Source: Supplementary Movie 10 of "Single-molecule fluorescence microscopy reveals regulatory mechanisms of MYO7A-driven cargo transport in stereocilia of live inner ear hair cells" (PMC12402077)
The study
The authors use light-sheet microscopy (diSPIM) to follow single myosin molecules in stereocilia, the actin-based protrusions of live hair cells, in explants of mouse utricle and saccule, and test what controls the motor MYO7A.

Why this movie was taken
It tests a MYO7A motor-and-neck fragment whose C-terminus is tethered to F-actin. A P2 mouse vestibular hair cell co-expresses HaloTag-MYO7A-HMM-FKBP and FRB-DFCR-EGFP, a harmonin b fragment with an F-actin-binding domain; 500 nM AP21987 couples the two. Only sparse HaloTag molecules are labelled (0.3 nM JFX554) and shown, as dark signal on a light background; the dye can bleach or go dark. Single plane, one frame per second, 100 ms exposure, at 37 °C; printed clock 0 to 499 s. Scale bar 5 µm. Structures are not labelled. Magenta circles, where present, are the authors' marks on selected molecules.

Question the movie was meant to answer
How do single MYO7A fragments behave in stereocilia when coupled to the harmonin b fragment, and do they change position over time?

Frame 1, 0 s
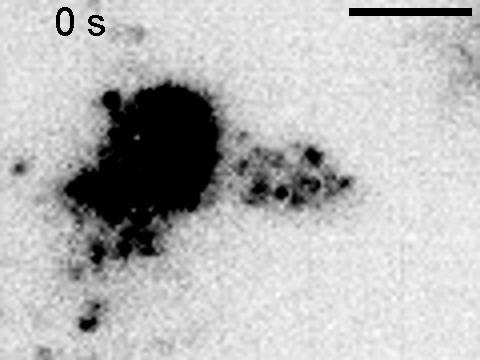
A vestibular hair cell senses head motion with its bundle of stereocilia, protrusions packed with parallel actin whose barbed ends face the tips. MYO7A walks toward barbed ends and, in mature bundles, gathers with harmonin b near the upper tip-link anchor. Here the motor lacks its own tail: the HMM-FKBP fragment keeps the motor and neck, and AP21987 couples it to FRB-DFCR-EGFP, whose harmonin b segment grips F-actin. Each complex can therefore hold actin at both ends. The experiment asks whether that second foothold lets the motor stay on the filaments and creep tipward, or instead pins it in place as a drag.

At the start, labelled motor fills what is probably the cell body, so densely that single molecules cannot be separated there. Beside it, a tapering field about 5 µm long holds discrete puncta over a fainter haze; this is most likely the hair bundle, its far end toward the stereocilia tips. Motor has thus already entered the protrusions. The sharp puncta suggest molecules held nearly still during the 100 ms exposure, while the haze may be freely diffusing or out-of-focus motor. The darkest spots could contain several molecules. Whether any puncta are walking cannot be judged from one frame.

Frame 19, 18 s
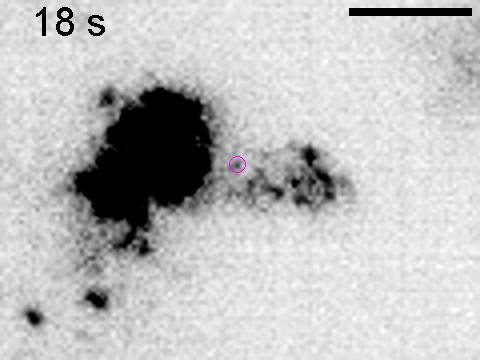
One motor complex has probably bound actin near the base of the bundle. A circled punctum between the cell body and the field of stereocilia is marked by 9 s and stays within about 0.1 µm until 18 s, though fainter at the end. Free diffusion would carry a protein out of a spot that small almost at once, so something is holding it, plausibly the motor head, the harmonin b foothold or both. MYO7A is a slow motor, so nine seconds without obvious advance cannot separate a pinned complex from one creeping tipward.

This complex is not alone in holding. One very strong spot and at least one site at the bundle's far edge keep their places from the start, and several weaker sites brighten and dim without moving. Between them, other puncta come and go within seconds, through brief binding, diffusion, blinking or movement out of plane. The bundle thus seems to contain a well-anchored population over a more mobile one. Bright patches around the cell body also shift, perhaps organelle-associated or clustered motor, and say little about stepping.

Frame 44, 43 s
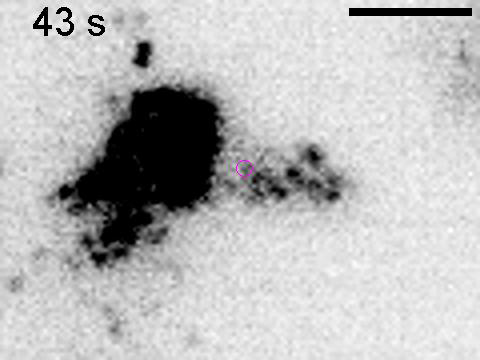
The circled motor complex now appears to be creeping tipward while staying bound to actin, the first hint that the harmonin b foothold does not simply pin it. It holds until about 28 s, sits roughly 0.2 µm farther from the cell body between 32 and 40 s, and its mark is about 0.3 µm from the start by 43 s. The average is roughly 10 nm/s, near the 8–22 nm/s reported for dimerised human MYO7A [PMC12125552]. Myosin-7 motors need dimerisation to work this way, whereas each coupled fragment here probably has one head. The actin-binding tether may act as the second foothold, keeping the motor near the filament whenever its head lets go. The signal recovers strongly at 22 s, so the dimness at 18 s was not loss of the molecule; it is faint again by 43 s, making its latest position less certain.

One molecule over so short a distance is not proof: the neighbouring cell-body edge also shifts, so tissue motion could contribute. Farther along, the strong spot and the far-edge site still hold their places while other signal flickers, so anchored and mobile motors coexist within the bundle.

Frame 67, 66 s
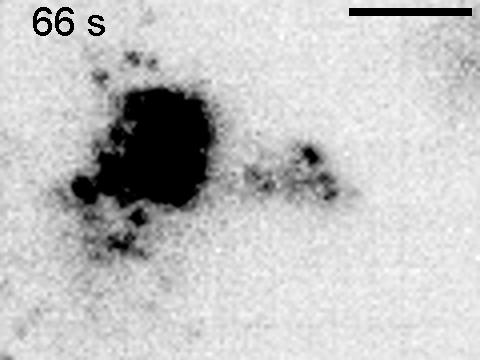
The marked motor complex now moves tipward in a short burst and then sits still, so its earlier creep looks more like episodes of advance between pauses. It moves about 0.35 µm farther from the cell body by 47 s, then holds within roughly 0.1 µm until at least 58 s. The pause fits the harmonin b foothold, a stalled motor head or both gripping actin. The burst, near 90 nm/s, is fast for MYO7A; a brief slip or diffusion before rebinding is possible, as is a switch to a neighbouring molecule, since the signal was faint at 43 s. Tissue motion is a weaker explanation than I suggested earlier, because the persistent dark spot farther along the bundle barely shifts.

The mark is gone by 62 s, so bleaching, blinking, detachment or loss from the plane could each have ended the track. Meanwhile motor-rich patches thin at the cell body's far side, probably through organelle movement or changing focus.

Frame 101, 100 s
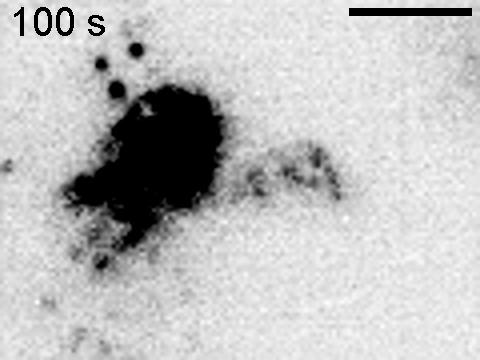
The bundle's strongest motor spot begins to lose signal but keeps its hold on actin. It declines gradually from about 85 s, and the drop may have started earlier because the spot was at the limit of the display. Such a slow fall suits a site with several tethered motors that bleach or go dark one after another; the dimming alone cannot show that harmonin b released actin. The spot also shifts about 0.25 µm tipward between about 77 and 100 s. A site at the bundle's far edge shifts the same way by about 0.2 µm, and the cell-body edge ends farther forward too. This is therefore mostly tissue motion, not stepping, and means that short advances in this movie need a local reference inside the bundle.

Several other sites, including the far-edge one, carry signal throughout and simply flicker in place, while weaker puncta between them turn over. Beyond the cell body, round spots sharpen from 83 s and number three by 100 s. They are probably motor-loaded vesicles or aggregates moving into focus, too intense to be obvious single motors.

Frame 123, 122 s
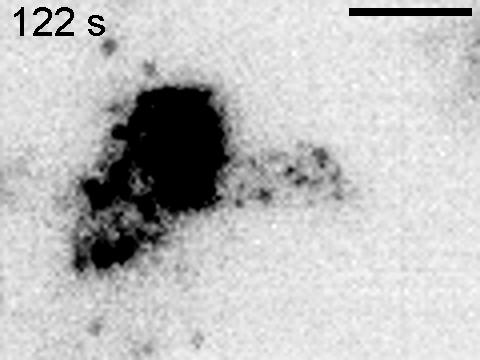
Harmonin-coupled motors stay bound at several fixed sites, with no tipward run that can be followed. The strong outer site, two sites at the far edge and at least two in mid-bundle carry signal throughout, flickering from second to second. Those measured shift together by only about 0.1 µm or less, so they are attached to the same actin scaffold and the tissue moves slightly beneath the view. Holds lasting the whole interval are far too long for diffusing protein. Each site could be one tethered motor blinking, several motors, or successive motors visiting the same actin. Near the base, another complex has kept its place since about 95 s, held by the motor head, the harmonin b foothold or both.

The cell body is much more mobile. The round spots beyond it rearrange within seconds, one meets its edge by 107 s, and the rest fade from 115 s. On the side away from the bundle, motor-rich material gathers into a clump. Such intense, coarse motion fits vesicles or organelles carrying many motors, plus focus changes, rather than single MYO7A fragments walking.

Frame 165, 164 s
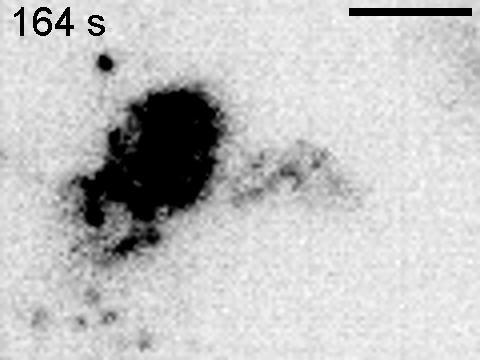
Some of the longest holds now end in place, without the motors moving off toward the tips. A far-edge site present since 0 s drops out at about 128 s, its neighbour at about 148 s. The base complex ends near 140 s after holding since about 95 s, some 45 s in all. Each loses signal at a fixed position, as expected if the last fluorescent motor bleaches or goes dark, though release or loss from the plane would look the same. Disappearance therefore says little about how long harmonin b can hold actin. The outer and mid-bundle sites flicker and dip but still carry signal at 164 s, within about 0.2 µm of where they were.

By 164 s many puncta soften into haze and others line up obliquely from base to mid-bundle, perhaps motors along one or a few stereocilia. The cell-body edge has also drawn back about 0.3 µm, so a small tilt or focus shift probably explains much of this.

The clump in the cell body breaks into small spots after 143 s and has mostly gone by 164 s. Round bodies outside the cell brighten and fade within seconds, favouring mobile, motor-loaded vesicles or debris crossing focus.

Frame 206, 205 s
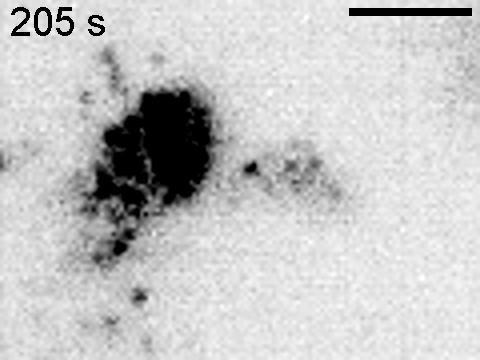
The harmonin-coupled motors are still holding sites on stereocilia actin rather than travelling far along it. The outer, mid-bundle and inner sites carry signal throughout and all end about 0.15 µm closer to the cell body, whose edge also draws back, so the tissue has carried the bound complexes rather than motors stepping backward. Near the base, a new site is occupied from about 172 s, strengthens from about 180 s with second-to-second flicker, and becomes intense by 205 s. One blinking tethered motor could explain the flicker. The final brightness, though, suggests that more than one labelled motor has gathered there, or that a motor-loaded particle has entered focus. No path leads into the site from the cell body, so delivery by walking is not shown.

The motor-rich cell body continues to reorganise, breaking into lobes on the side away from the bundle. Just outside, one body pairs or elongates from 178 s and fades by 205 s, again more like mobile vesicles or debris crossing focus.

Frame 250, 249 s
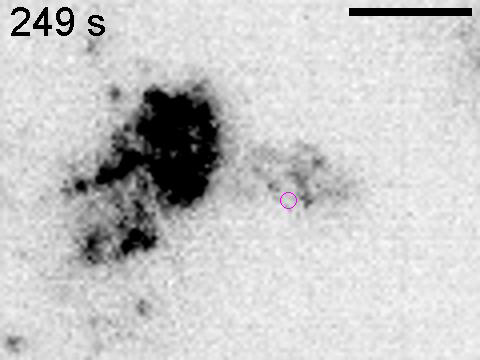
Tethered motor complexes now make the clearest tipward displacements so far, and they come as sudden jumps between holds rather than a steady walk. The intense punctum near the stereocilia base stays put from 205 to 214 s; signal then appears about 0.5 µm farther along the bundle at 215 s, stays there to 218 s, and lies a further 0.3 µm on from 219 to about 224 s. Neighbouring sites barely move, so tissue drift cannot explain it. Dimerised human MYO7A covers only about 8–22 nm each second [PMC12125552], so its power strokes alone cannot span these gaps. The motor may let go, slide or diffuse along actin and be caught again, with the harmonin b foothold helping recapture. Weaker signal remains at the starting site, so a handoff between molecules is also possible. The track ends by 225 s.

A second marked molecule, at the bundle's side, holds within about 0.1 µm from 240 to 248 s. At 249 s its place is empty and a punctum appears about 0.8 µm farther tipward, as one molecule jumping would look. The cell body's motor-rich material again redistributes, drawing into an arm away from the bundle.

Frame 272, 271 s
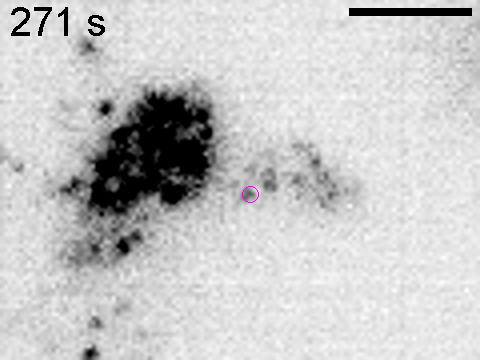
The harmonin-coupled motor at the bundle's side behaves like one molecule alternating holds and jumps toward the tips. After its 0.8 µm displacement at 249 s, it stays within about 0.1 µm until 257 s. That site then goes dark at 258 s just as signal rises 0.6 µm farther along, where it flickers faintly until 261 s. Each site empties as the next fills, which favours a single motor, although a chance exchange between two is not excluded. Both moves happen within about a second, far faster than MYO7A steps, so release followed by sliding or diffusion and rebinding is likelier than walking; why these moves go tipward is not shown.

Near the base, another complex becomes strong by 264 s, moves about 0.2 µm tipward within two or three seconds, then holds until 271 s. Farther out, an unmarked punctum may shift about 0.5 µm tipward from 257 to 262 s, but crowded signal makes its identity uncertain. The long-held outer, mid-bundle and inner sites keep their places meanwhile, so anchored and jumping motors coexist on this bundle.

Motor-rich lobes in the cell body separate by 256 s and regroup by 271 s, again organelle-scale movement.

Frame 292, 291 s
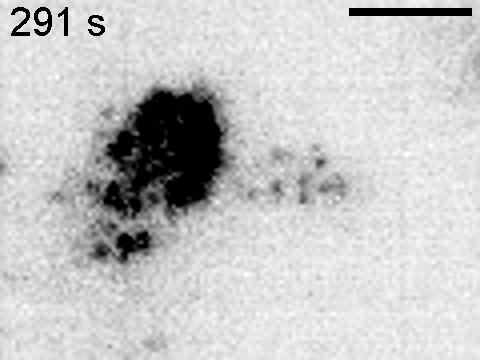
The tethered motor near the bundle base again pauses and then jumps, consistent with the harmonin b foothold allowing intermittent movement. It stays within about 0.1 µm from 271 to 278 s, with the signal strongest at 274 s. At 279 s that site fades to near background and signal appears 0.3–0.4 µm tipward, where it lasts until 281 s. Covering that gap within a second is too fast for MYO7A stepping, so a release, slide and recapture fits better. It is gone and unmarked by 282 s; a punctum farther along could be the same motor, but a long-held site already occupied that place.

Nearer the tips, the strong outer site holds within about 0.15 µm from 278 to 291 s, as it has done before. From 270 to 276 s another unmarked signal may have moved about 0.6 µm toward the tips, though it flickers too much to be sure.

The base complex stayed put while the cell-body edge advanced about 0.2 µm by 274 s, so that edge is a poor tissue reference: moving motor-rich organelles may shift it. The long-held sites inside the bundle are the better one. Lobes within the cell body continue to split and regroup.

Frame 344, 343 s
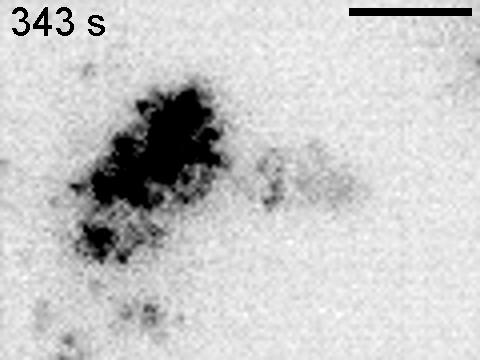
The most enduring motor site in the bundle now ends. The outer site, occupied since 0 s through flicker and gradual dimming, falls to background at about 321 s without moving away. A fixed position for over five minutes means something there keeps binding or retaining motor; the ending fits bleaching of the last labelled molecule, though release or a small tilt is possible. The mid-bundle site also keeps its place and weakens by about 340 s.

In the inner half of the bundle, other motors hold. One level about 2 µm from the cell body carries signal at both ends of the interval and stands out from 317 s. By 343 s it forms a loose row about 2 µm long across the bundle, so it probably spans neighbouring stereocilia rather than showing motors queued along one. Haze toward the tips suggests motor remains there, diffusing or out of focus. No tipward run can be followed.

In the cell body, a motor-rich lobe separates by 308 s and regroups by 317 s. By 343 s the material thins beside the bundle base and forms an oblique band, consistent with organelle rearrangement or changing focus.

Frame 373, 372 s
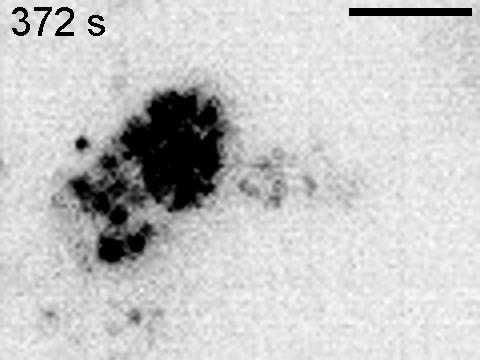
Harmonin-coupled motors hold fixed sites in the inner bundle, and a few weaker signals seem to move between sites. Two sites about 2 µm from the cell body keep their places through the interval, and a third, about 1.5 µm out, is occupied steadily from 364 s. The row therefore reflects lasting local binding more than a passing crowd, although blinking and exchange of molecules cannot be separated. Between 355 and 357 s the motor signal at the third site gives way to signal 0.4 µm tipward, a short jump resembling the earlier ones; the original place fills again by 363 s, so more than one molecule or a return is involved. Farther out, a faint signal appears at 366 s and is about 0.6 µm nearer the tips by 372 s, possibly another advance, but too dim to be certain. Outer puncta also flicker at 348 and 367 s, so the tips have not lost all motor.

In the cell body, motor-rich material fills the thinned area beside the bundle base by 353 s. The separate lobe on the far side splits by 367 s, and by 372 s rounded bodies up to about 1 µm wide stand apart. These are probably motor-loaded vesicles or aggregates rearranging, partly revealed by focus.

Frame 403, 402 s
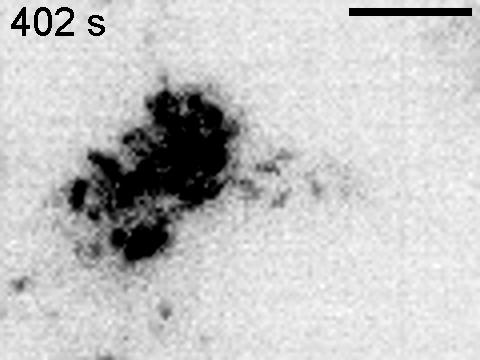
Motors near the base stay anchored while a mid-bundle signal moves both ways, so not every displacement is tipward. A punctum just beyond the inner group holds within about 0.15 µm until 382 s. Signal then recurs about 0.4 µm nearer the base from 386 to 390 s, lies farther out again at 398–400 s, and changes place from second to second by 402 s. Neighbouring sites stay within about 0.1 µm, so tissue motion does not explain this. A coupled motor could be slipping or diffusing between bouts of binding, or several molecules could be visiting one stretch of actin.

About 1.5 µm from the cell body, one motor site is occupied throughout and is strongest from about 378 to 390 s; weaker sites beside it also persist. One motor punctum near the outer end stands out at 387 s but cannot be traced, consistent with brief binding, blinking or passage through the plane.

In the cell body, the separate rounded bodies give way by 377 s to one compact lobe. It stays nearly still until 397 s, then lies about 0.6 µm nearer the main mass at 402 s. Clustering of motor-loaded organelles is plausible, but fusion is not shown.

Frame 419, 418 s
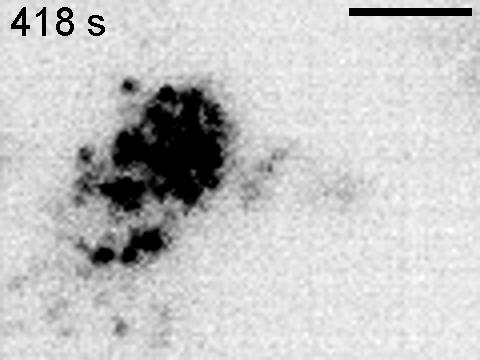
The mid-bundle motor signal keeps changing place along the stereocilia while neighbouring motors stay anchored. It is displaced by 0.4–0.5 µm both toward and away from the base within seconds, is nearer the cell body at 410–412 s than at 402 s, drops out at 413 s and is back by 416 s. Sites on either side of the inner bundle hold within about 0.1 µm, so the tissue is not carrying it; the cell-body edge draws back, but organelles can move that edge on their own. Loosely held motors slipping or diffusing between brief bindings would look like this, as would several molecules taking turns on one stretch of actin. Movement both ways is not the signature of a motor walking only toward barbed ends.

In the inner bundle, puncta sharpen at 413 s and soften into an oblique row by 418 s, though two of the long-held sites persist; a third fades by 414 s. Haze remains nearer the tips.

In the cell body, an arm of motor-rich material forms by 407 s, breaks up and re-forms by 413 s. The compact lobe gives way to a short row of rounded bodies by 418 s, so the clustering at 402 s was probably not fusion.

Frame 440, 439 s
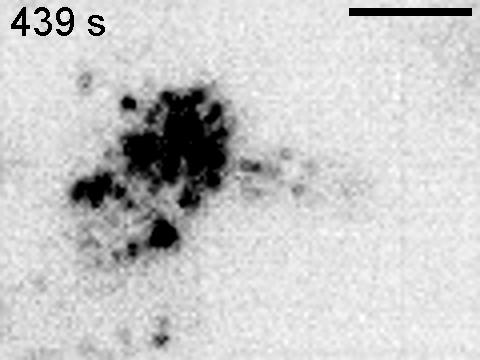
Two harmonin-coupled motor sites in the inner bundle keep hold of stereocilia actin without progressing toward the tips. One, roughly 1.5 µm from the cell body, is occupied throughout and has now lasted more than a minute within about 0.2 µm. A neighbour recurs at nearly the same place from 422 to 439 s. Tethered motors could be held by the head, the harmonin b foothold or both, while blinking or replacement explains the flicker. At 439 s the stronger signal looks elongated toward the cell body. The neighbour does not shift with it, so a second motor passing beside the site is likelier than whole-bundle drift.

Farther out, motor signal is much less settled: puncta appear at changing places in mid-bundle from 427 s, a faint row lies along the bundle at 432 s, and a distinct punctum follows at 436 s. No route into that site can be traced. Brief binding and slipping along actin fit better than lasting attachment.

In the cell body, the short row of rounded bodies draws into a compact lobe that stays nearly still from 425 s, while a second motor-rich arm repeatedly joins the main mass and stands apart by 439 s. This fits organelles clustering and separating, with focus changes contributing.

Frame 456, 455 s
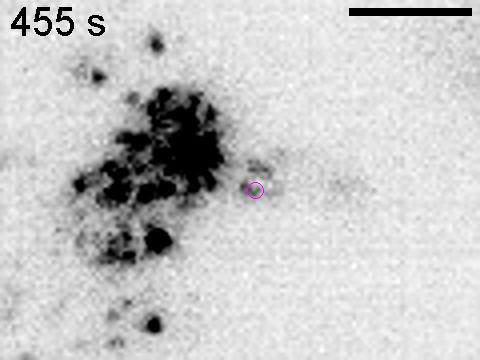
Harmonin-coupled motor sites near the bundle base keep their hold on stereocilia actin, and none shows a sustained tipward run. The newly marked molecule, about 1.3 µm from the cell body, stays within roughly 0.1 µm from 452 to 455 s. It occupies the place where I noted a recurring neighbour from 422 s, and signal returns there repeatedly from 442 s onward. This could be one tethered motor blinking while its head or the harmonin b foothold holds actin, or successive motors binding there; the intermittent signal cannot decide. The older site beside it carries signal throughout, extending that hold to about 90 s. Another site at the bundle's side, about 2.3 µm out, remains within 0.2 µm from 439 to 452 s, peaks at 450 s, then weakens. The mid-bundle punctum is gone by 442 s, while mostly haze persists toward the tips.

In the cell body, the motor-rich arm rejoins the main mass by 442 s and then loosens into small bodies, whereas the compact lobe persists. New round bodies outside the cell at 455 s are probably vesicles or debris entering focus.

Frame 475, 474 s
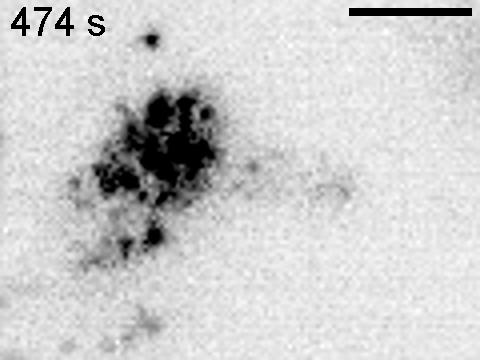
A harmonin-coupled motor near the bundle base leaves its hold and advances toward the tips, so the stillness I saw at 452–455 s looks more like a pause than permanent pinning. Its mark barely shifts until 458 s, then moves about 0.5 µm along the bundle by 464 s, near 85 nm/s. A neighbouring punctum at the base and the compact motor-rich lobe both stay within about 0.15 µm, so tissue drift cannot explain it. Active stepping with the harmonin b foothold limiting escape is plausible, but the rate is high for MYO7A, and faint signal at 461 s allows a slip or a switch between molecules. It is unmarked by 468 s and cannot be followed further.

By 474 s most bundle puncta have softened, leaving weak signal near the base and toward the outer end. The compact lobe and the bodies outside the cell also shrink or fade while the cell-body edge draws back about 0.25 µm, so tilt or focus change probably contributes, rather than motor release alone.

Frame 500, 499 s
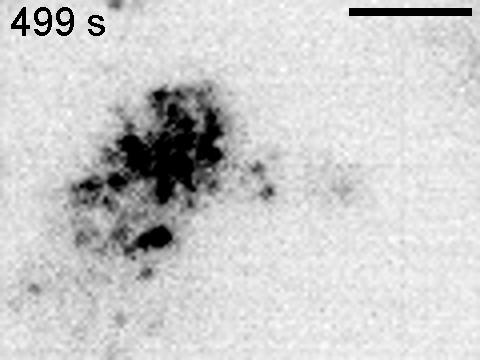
Harmonin-coupled motors end the movie much as they behaved through most of it, anchored at sites near the stereocilia bases while weaker signals come and go. The site about 1.5 µm from the cell body carries signal throughout the interval, within about 0.2 µm, and so has held for more than two minutes. Several tethered motors, one very long-lived complex or successive motors binding the same actin could all produce this. A second punctum stands out beside it at 499 s; signal there changes place over the last ten seconds and no route into it can be traced. Weak signal also persists near the outer end, without clear tip accumulation. The return of sharp inner puncta supports focus change or blinking behind the softening at 474 s.

Across the movie, the few tipward jumps argue against permanent pinning of every motor by the harmonin b foothold. They are too abrupt for MYO7A walking alone and often uncertain in identity, so they do not establish sustained walking.

In the cell body, the compact lobe regains its size by 478 s, then elongates toward a smaller body's former place by 499 s; clustering or overlap is plausible, but fusion is not shown.

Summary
MYO7A can walk along stereocilia actin toward its tipward barbed ends. Here AP21987 should couple each probably single-headed motor-and-neck fragment to a harmonin b segment that also grips actin, so a complex could hold on even when its head lets go. Labelled motor packed the cell body and already occupied the bundle at 0 s. Most discrete bundle signal then stayed at fixed sites: one outer site from 0 to about 320 s, inner and mid-bundle sites for well over 100 s, and one near the base from 364 s to the end. These sites shifted together by 0.1–0.3 µm when the tissue moved. A few marked motors near the base or side held for seconds and then moved tipward: 0.3 µm by 43 s and 0.35 µm more by 47 s, 0.5 and 0.3 µm at 215 and 219 s, 0.8 and 0.6 µm at 249 and 258 s, 0.3–0.4 µm at 279 s, and 0.5 µm from 458 to 464 s. Mid-bundle signal at 386–416 s moved both ways. Over the movie, outer and mid-bundle signal fell to about a quarter or less of its start, while signal nearest the base kept about half; bleaching, tilt and focus change probably explain much of this. Motor-rich bodies in the cell body split and regrouped throughout.

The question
The movie answers this partly. Most labelled sites stay put for tens of seconds to minutes, and a few marked molecules change position tipward, as holds separated by jumps. The 249 and 258 s jumps are the clearest, because each site empties as the next fills. Jumps of 0.3–0.8 µm within about a second far exceed the 8–22 nm/s of dimerised human MYO7A [PMC12125552], so release, sliding or diffusion and recapture is likelier than continuous walking; the slower moves up to 47 s and at 458–464 s could include stepping. This argues against permanent pinning of every motor. It does not show that coupling caused the movement: in the same study's movies, HaloTag-actin holds sites about as long, free HaloTag mostly does not, and uncoupled motor fragments both hold sites and make marked tipward steps. No clear tip accumulation appears by 499 s.

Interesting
Why do some sites last for minutes? Harmonin b can self-assemble as well as bind F-actin [PMC5493754], so clusters could retain several motors, if this fragment keeps that ability; a motor stuck on actin or repeated visits are alternatives. The long occupancy is clear, its cause a guess. Bleaching-step counts and imaging the EGFP-tagged fragment at the same sites would help.

What carries a motor 0.5 µm in a second, and why mostly tipward among the marked molecules? The authors chose which molecules to mark, so the bias needs an unselected count of jumps in both directions. Imaging at ten frames per second, with motor-dead and uncoupled fragments, would separate fast sliding from a handoff between molecules.

Motor-rich bodies in the cell body cluster and separate within seconds, as at 402–418 s. They may be vesicles carrying motor, aggregates or dye-loaded lysosomes. I am confident they rearrange, not what they are. Lysosome and endosome markers, a dye-only control and microtubule disruption would help.

